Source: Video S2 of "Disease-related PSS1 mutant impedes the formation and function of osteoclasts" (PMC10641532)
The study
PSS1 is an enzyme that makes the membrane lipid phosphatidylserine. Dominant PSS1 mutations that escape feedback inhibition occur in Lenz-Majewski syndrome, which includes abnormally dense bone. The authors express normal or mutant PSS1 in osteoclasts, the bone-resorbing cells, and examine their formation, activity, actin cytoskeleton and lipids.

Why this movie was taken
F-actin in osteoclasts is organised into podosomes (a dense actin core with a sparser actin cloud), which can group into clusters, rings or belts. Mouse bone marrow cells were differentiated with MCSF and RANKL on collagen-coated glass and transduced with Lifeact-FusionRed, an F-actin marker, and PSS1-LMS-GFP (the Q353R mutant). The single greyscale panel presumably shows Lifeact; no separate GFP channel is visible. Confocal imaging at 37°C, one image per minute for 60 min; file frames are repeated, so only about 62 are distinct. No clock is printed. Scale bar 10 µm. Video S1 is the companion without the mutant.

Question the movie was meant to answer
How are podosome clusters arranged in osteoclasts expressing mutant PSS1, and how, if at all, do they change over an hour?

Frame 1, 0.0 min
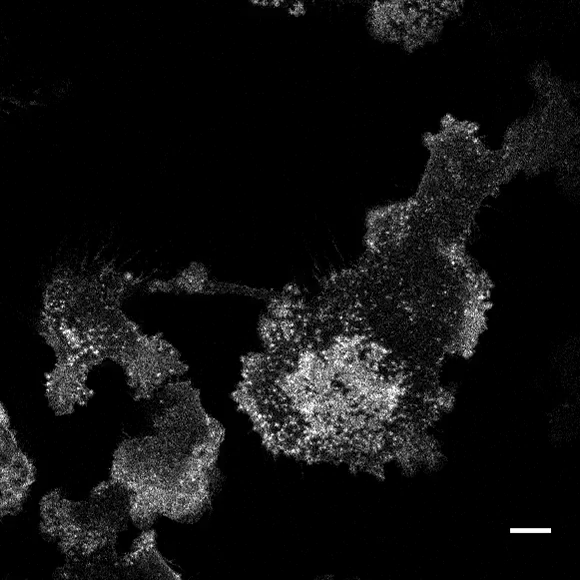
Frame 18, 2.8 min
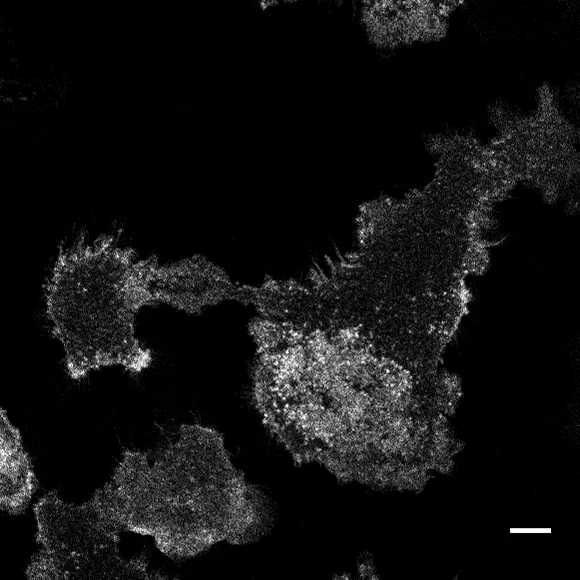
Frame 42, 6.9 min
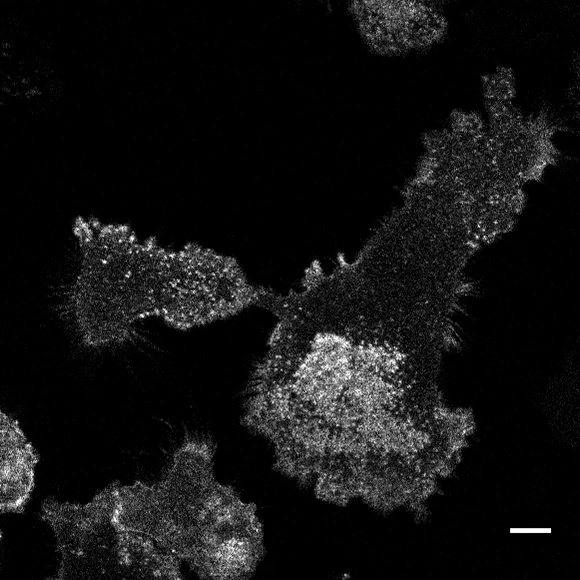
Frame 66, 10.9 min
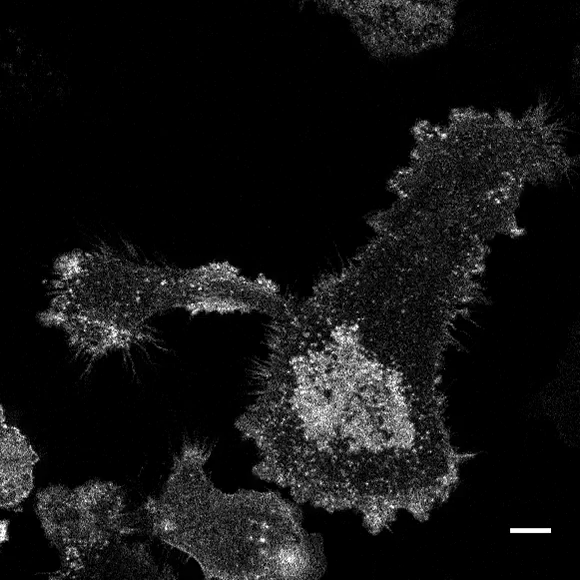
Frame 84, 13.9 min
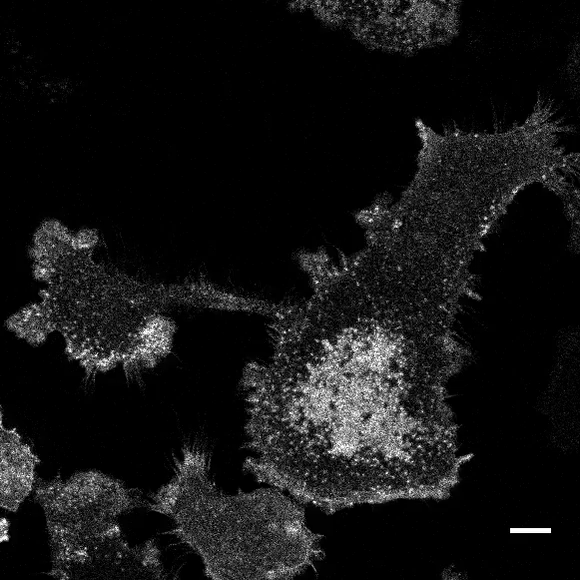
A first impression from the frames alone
The small neighbour switches polarity back and forth with a regular cycle of about 20 min. Seen: the bridge begins to swell near 0-2, 19.9, 39-40 and 60 min. Each of the first three swellings grows into a broad sheet toward the large cell (about 7, 24-28 and 44-49 min), then collapses to a strand while the far end spreads lobes (about 12-17, 32-37 and 53-58 min). The notes record the reversals singly but not this even spacing. Inference: a tethered cell may act as a two-ended oscillator in which Rac-driven protrusion and Rho/myosin-driven contraction alternate, possibly because its ends compete for membrane, actin or podosome components. Three cycles are suggestive, not proof of a clock.

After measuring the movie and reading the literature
One bridged osteoclast compartment seesaws about every 20 minutes
In one of one measurable case, a small compartment joined by a thin bridge to a large mutant osteoclast grew first at one end and then at the other, with its bridge side peaking three times about 20 minutes apart; 11 other regions measured the same way showed no such rhythm.

Not tested first: no longer movie, no second bridged compartment and no signalling or tension read-out exists here, so a clock, its mechanism and the role of the bridge or mutant stay open. Everything below rests on 1 compartment and 2 full intervals.

Beside the large mutant osteoclast lies a smaller Lifeact-positive compartment joined to it by a bridge. It does alternate its ends. A bright sheet fills the bridge side; by 12-16 min it has shrunk to a strand and the far end has put out ruffled lobes; the sheet returns at 24-28 min, the lobes at 35-38, the sheet at 45-49 and the lobes at 53-57 min.

Segmenting all 61 real images, bridge-side area peaks at 8-9, 26-27 and 47 min and far-end area at 15-16, 36 and 56 min, with correlation -0.82 after detrending, -0.57 before. Independent ends would give -0.82 in 0.5% of simulations. The two regions swing around a nearly still middle, so this is shape change, not stage movement.

Regularity is weaker. Autocorrelation peaks at 20-21 min (p 0.0007-0.005), but a spectral test gives 0.04-0.12, tip crossings vary from 6.8 to 13.6 min, amplitude falls, and the compartment was picked by eye. The same test on 11 other regions in the two movies found nothing: the method is selective, but the rhythm does not repeat. The large cell's edge recurs only weakly at 15-17 min.

The first reader's fourth swelling, at 60 min, arises at the large-cell end of the bridge. 'Neighbour' is also uncertain: the authors outline this compartment as part of the osteoclast at 30 and 60 min but not at 0. A brightness step at the neck is not decisive. Total area is not conserved, so competition for fixed membrane is not shown.

The paper does not report this: its text concerns podosome clusters and Figure 2D samples every 30 min; the supplement has no shape dynamics.

The kind is known: seesawing arms in branched cells (nearest), end-to-end reversal on short lanes, and osteoclast compartments on thin bridges. What is left is one well-measured example in a bridged osteoclast compartment; I found no paper describing it in ten searches of open papers. Deciding tests: many bridged and free compartments filmed for hours, then cutting the bridge.

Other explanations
1. Stochastic reversals with no preferred period. For: two intervals, uneven tip crossings, spectral p 0.04-0.12, chosen by eye, no repeat in 11 other regions. Against: bridge half-periods near 10 min after the first, ACF p <= 0.005. About 50%.
2. Ordinary osteoclast edge cycling seen in a long thin shape. For: weak 15-17 min recurrence at many large-cell edge sectors (ACF 0.14-0.45). Against: shorter period; arm tip and base of the large cell are not opposed (r = -0.06). Possibly the same machinery; about 35%, overlaps with 1 and with the best explanation.
3. The 'neighbour' is an arm of the same osteoclast or a fusing partner. For: authors' Fig. 2D outline excludes it at 0 but includes it at 30 and 60 min; bridged osteoclast compartments are documented; bridge present in nearly every frame. Against: brightness step at the neck and a dim floor that stays different, 28-33 vs 16-20, which thickness could explain. Undecided; affects the word 'neighbour', not the cycle.
4. Drift, focus, repeated frames, bleaching. Against: one new image per minute; ends move oppositely; other regions lack the rhythm. Under 3%.
5. Guidance or contact by lower neighbours, which touch the far end at 0 and after 55 min. Could distort the first and last turns; untested; about 15% as main driver.

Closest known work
Nearest: PMC12757058 (opened, passages): seesaw oscillations of protrusive activity at the tips of competing arms, shown experimentally in HUVECs and in simulations for macrophage parameters; noisy length-speed cycles in macrophages. Same: alternating activity of competing arms. Differs: hexagonal adhesive patterns, no osteoclast, no bridge. It cites Ron et al. Nat Phys 2024 (not opened).
PMC7153896 (opened, passages): quasi-periodic pole-to-pole motion of MDA-MB-231 cells on short lanes; imposed boundaries, reversal time about 100 min.
PMC7380942 (opened, passages): Rac1/RhoA waves, movement cycle about 45 min; a possible mechanism, but no swapping of ends in the passages read.
PMC3349023 (opened, passages): mouse and rabbit osteoclast compartments on thin bridges, fission and re-fusion over hours; no periodic reversal in passages read.
PMC5532409 (opened, passages): actin tubes 1-5 um wide between osteoclasts; no cycle in passages read.
PMC7554939 (opened, passages): osteoclasts extend long processes with metastable connections and wiggle; no period.
PMC6705860 (opened, passages): microglial waves of 6 s and 2 min.
PMC12392504 (abstract only): limit-cycle hopping of MDA-MB-231 on two-state patterns.
Left as new: one example of such a seesaw, about 20 min, in a bridged osteoclast-culture compartment on an unpatterned surface.

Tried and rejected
Repeated frames, drift, global brightness cycling as causes. Threshold, smoothing and split dependence: negligible. Conserved area passed between ends: not supported, CV 0.17. Rotating 16 min wave round the large cell: first measurement contaminated by clipping and a touching neighbour; remeasured, only weak recurrence with patchy phase, not claimed. Brightness equalisation as a fusion test: inconclusive. The 60 min swelling as a fourth cycle: rejected. The same rhythm in 11 other regions of both movies: not found.

